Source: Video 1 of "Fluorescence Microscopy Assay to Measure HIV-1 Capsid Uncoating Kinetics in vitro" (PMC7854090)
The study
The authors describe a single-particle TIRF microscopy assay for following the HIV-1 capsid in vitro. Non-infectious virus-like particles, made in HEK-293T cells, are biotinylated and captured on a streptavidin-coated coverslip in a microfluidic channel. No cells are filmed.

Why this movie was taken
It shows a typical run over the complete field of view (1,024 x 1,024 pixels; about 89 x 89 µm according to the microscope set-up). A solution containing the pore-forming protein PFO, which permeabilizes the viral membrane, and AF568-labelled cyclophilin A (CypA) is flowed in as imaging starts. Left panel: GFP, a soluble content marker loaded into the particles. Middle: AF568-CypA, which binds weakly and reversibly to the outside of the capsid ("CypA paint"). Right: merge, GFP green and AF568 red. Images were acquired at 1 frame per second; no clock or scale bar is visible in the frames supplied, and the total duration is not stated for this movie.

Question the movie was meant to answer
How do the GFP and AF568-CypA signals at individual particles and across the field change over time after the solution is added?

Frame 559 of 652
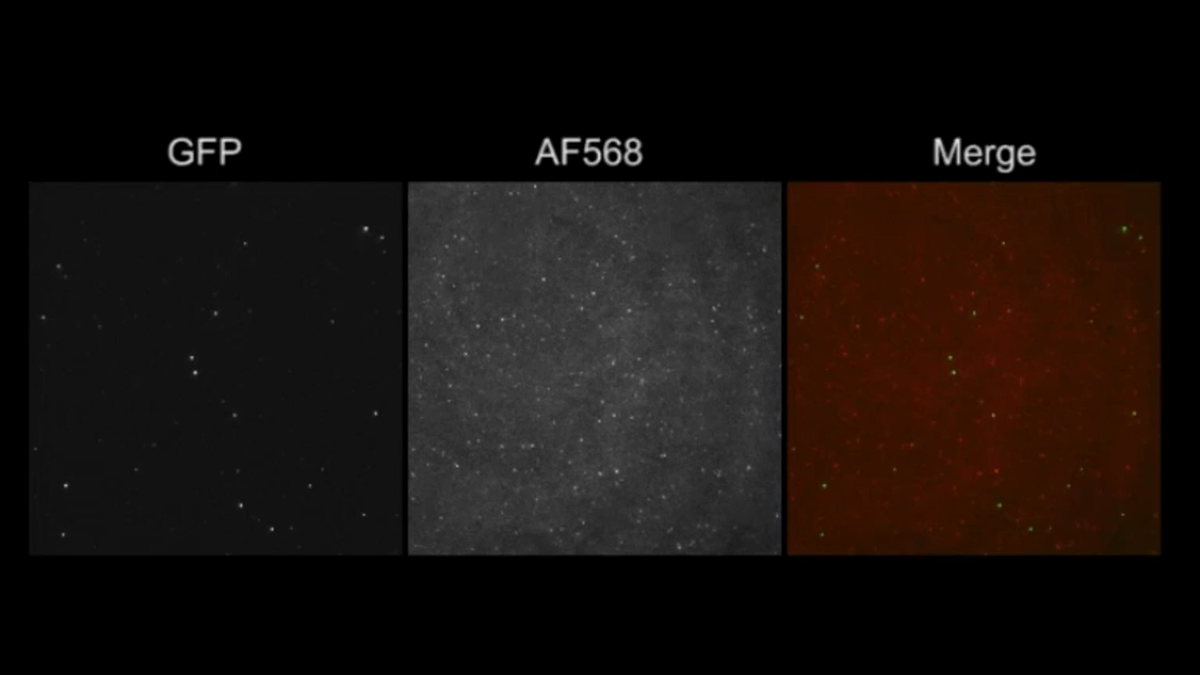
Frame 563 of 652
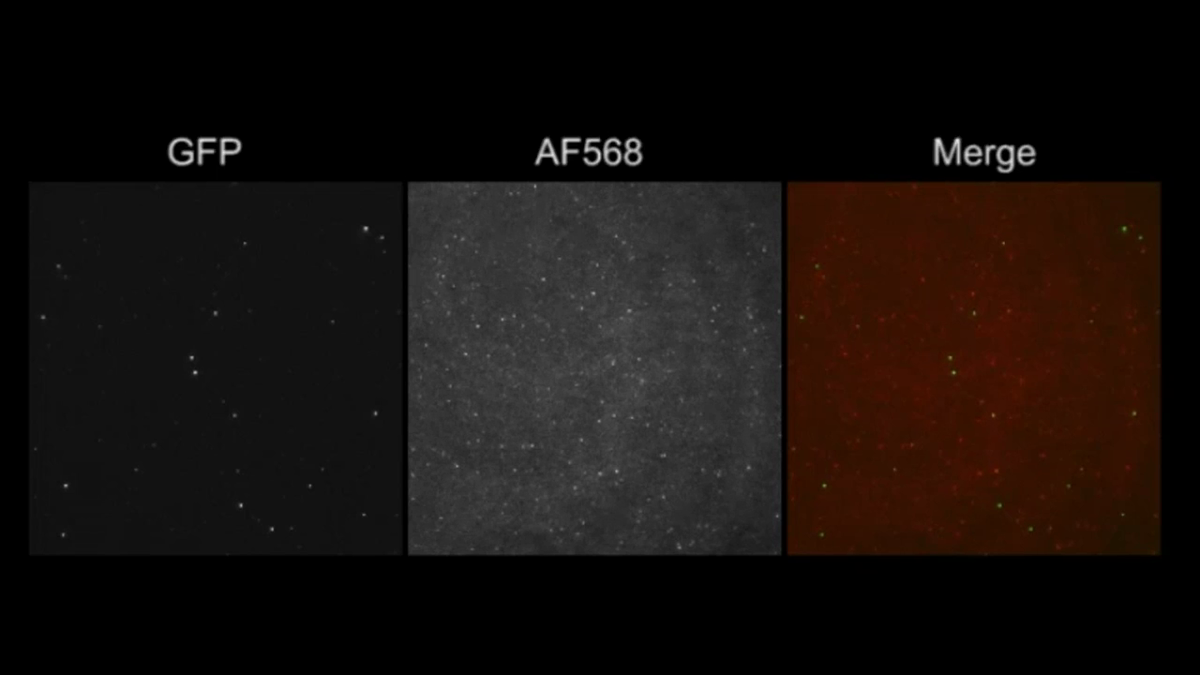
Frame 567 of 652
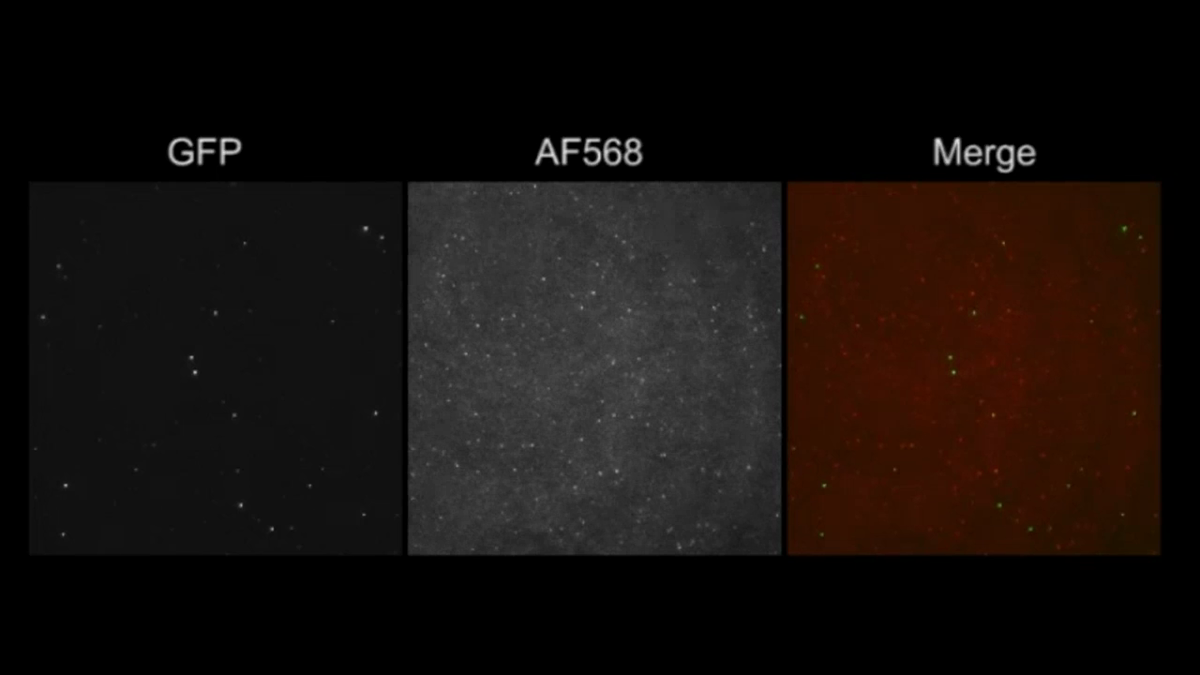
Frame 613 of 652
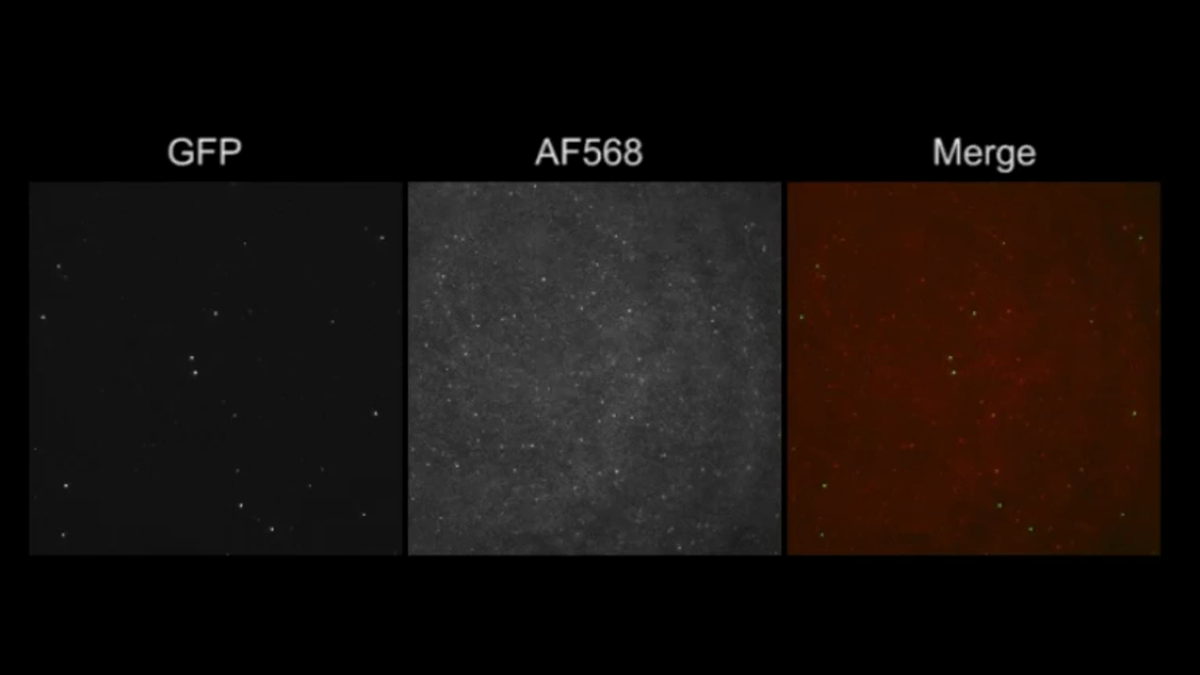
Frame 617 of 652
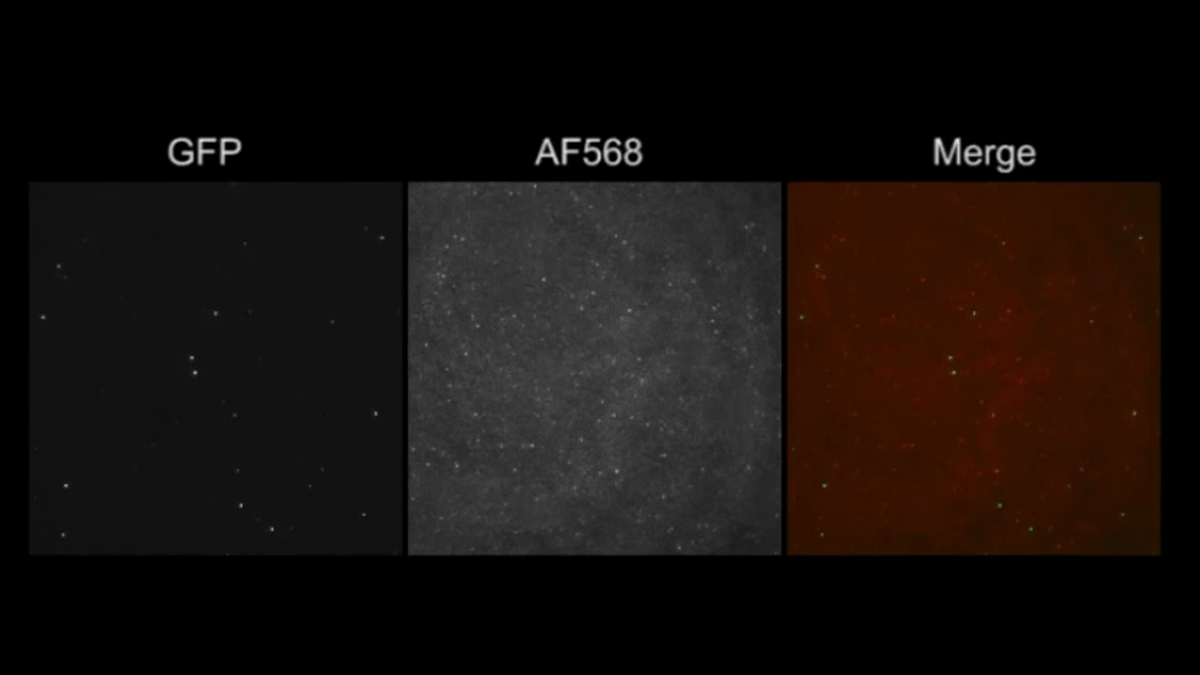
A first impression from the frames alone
One envelope seems to leak GFP slowly, over about two minutes, with CypA becoming clear only at the end. Seen: this particle's GFP declines gradually over about two minutes, while other envelopes empty within about two seconds and sealed neighbours stay nearly constant over the same period. A CypA spot is clear only near the last frame. Established: a complete PFO ring is far wider than GFP or CypA, so a finished pore should empty a particle almost at once. Inference: this may be a small or intermittent lesion, such as an incomplete PFO arc or a pore that opens and reseals. It could also be a capsid leaking trapped GFP through a small defect, or several unresolved small steps. The late CypA is hard to explain with one fully open pore. Only one case is reported, so it is a lead rather than a class.

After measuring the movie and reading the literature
One viral envelope seems to leak slowly
Almost every virus particle attacked by a pore-forming protein loses its green filling at once and takes up a red capsid stain within seconds, but one particle among about 500 lost its filling smoothly over about two minutes, with the red stain becoming clear only near the end.

One particle of 503 behaves as the first reader said. The tests that would show why (labelled PFO, fast raw traces, a PFO dose series) cannot be run here, so the cause is untested.

When perfringolysin O opens a viral envelope in this movie, GFP normally falls within about 2 frames (503 particles) and CypA reaches half its level in a median of 2 frames (313 particles). This particle holds its GFP until frame ~495, then declines smoothly with a time constant near 113 frames. CypA half-rises at frame 607, about 112 frames after the decline began; the 98th percentile of that gap over 314 onsets is 9.5. Width and position do not change, sealed particles keep at least 86%, and the merge panel agrees. A chance red spot at the site has a probability of ~2%.

The first reader found late CypA hard to explain. Arithmetic makes it expected: an envelope holds ~0.4 free CypA at 1 uM but a capsid binds ~73 (inputs), so a slow leak would take hours to paint a capsid. CypA rising within tens of frames suggests a later, wider opening. That is inference.

Evidence also goes the other way. Models with 5-8 small steps fit as well as or better than an exponential; simulations say at least 6-8 losses would be needed to look this smooth, with 12 passing 27% of the time. A static hole wide enough for GFP should empty an envelope in a fraction of a second by my estimate, and mature PFO pores are reported as stable, so a near-cutoff or flickering defect must be assumed. Late frames are less reliable, since many faint signals fade after ~550, and GFP does not finish emptying.

I first took particle 84 as a repeat: a clean exponential GFP loss of 43%, then CypA with nearly flat GFP. A further check weakened it. Two neighbouring red spots rise in the same frame as its own, one with almost no GFP, just after a field-wide image refresh. It is now a candidate only, as is dim particle 453. Video 2 shows 0 of 9 cases.

The source paper's passages and Figures 5-7 show only abrupt envelope loss and set aside uninterpretable traces. Gradual release under PFO is listed as an excluded class in the same laboratory's liposome study, and minutes-long single-virus GFP release has been read as a small pore. I found no report of CypA lagging slow GFP loss. This is a well-measured single event of a known kind, about 55% likely to be a small lesion that later widened.

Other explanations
1. Several unresolved abrupt losses in a cluster: ~20%. Supported by step-model BIC; trace noise is codec-correlated, so fits do not decide. Against: simulated random equal steps are as smooth in 0% (2-4 steps), 1.2% (6), 6.6% (8), 27% (12), true exponential 83%; spot width is constant and starting GFP is at the 33rd percentile. Flicker would also give small steps.
2. Immature Gag lattice releasing GFP slowly inside an open envelope: ~8%. CypA should then reach the lattice at once (inference).
3. Slow GFP loss with a red spot that arrived independently: ~7%. Orphan red spots are common (189 of 423 lie >3 px from any GFP site near the end), though chance overlap at one site is ~1.9%.
4. Bleaching, defocus, lift-off, display or codec: ~5%. Sealed neighbours, width and merge panel argue against. Many faint GFP residuals and CypA signals decline after ~550, so late values are less secure. Codec delays of ~12-24 frames are possible but not ~112.
5. GFP leaking from the capsid: ~3%; the fall starts from the full, unopened level and an accessible capsid should already be painted.
6. Intraviral pH dimming GFP: ~2%; external pH 7 is too mild for a 4-fold loss (established GFP behaviour; inference).

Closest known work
All opened as keyword passages.
PMC9457685 (same laboratory, eLife 2022), nearest: PFO on single dye-loaded liposomes; Figure 1 supplement 3 has an excluded class including 'multi-step, partial dye and gradual dye release'; small arcs open pores and keep growing. Same toxin and gradual class. Differs: liposomes, small dye, no inward-binding probe. I could not view its traces.
PMC3024281 (PLoS Pathog 2011): single ASLV pseudoviruses lose NC-eGFP over seconds to minutes; single-exponential loss over minutes read as a small long-lived fusion pore. Same reading of the same signal; differs: fusion protein, not PFO.
PMC3739801 (PLoS One 2013): delayed content release attributed to slow dilation of a nascent pore.
PMC6039174 (eLife 2018): parent assay; vast majority drop from one frame to the next, CypA equilibrates fast, uninterpretable traces excluded.
PMC4043118: pneumolysin arcs and small-conductance lesions.
PMC10086847: PFO pores, once formed, conduct stably; counts against flicker of a mature pore.
Left as new: one virion in which slow GFP loss under PFO is followed by late CypA entry, and the sink argument explaining the lag.

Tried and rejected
Particle 84 as a confirmed repeat: rejected after a check, because three nearby red spots half-rise in the same decoded frame. The statement that only 2 of 311 CypA onsets lack a GFP fall still holds as a count over detected particles, but it cannot carry the claim: 84 is one of those two and the other had almost no GFP left; the orphan spots were not in that census.
Coarse long-drop search: 40 of 503 exceed 20 frames, mostly two-step pairs or drop plus residual; 4 had no step above 30%, and two of those (341, 370) show an early abrupt drop. Smooth-decline filter: 8 of 529; besides the reader's particle, 84 and 453, these are slow drifts followed by a step (443, 289, 508), a small drift (402) and a filter miss (307). Step-versus-exponential BIC: inconclusive (noise autocorrelation 0.75). Video 2: 9 particles, abrupt drops apart from a noisy edge particle.

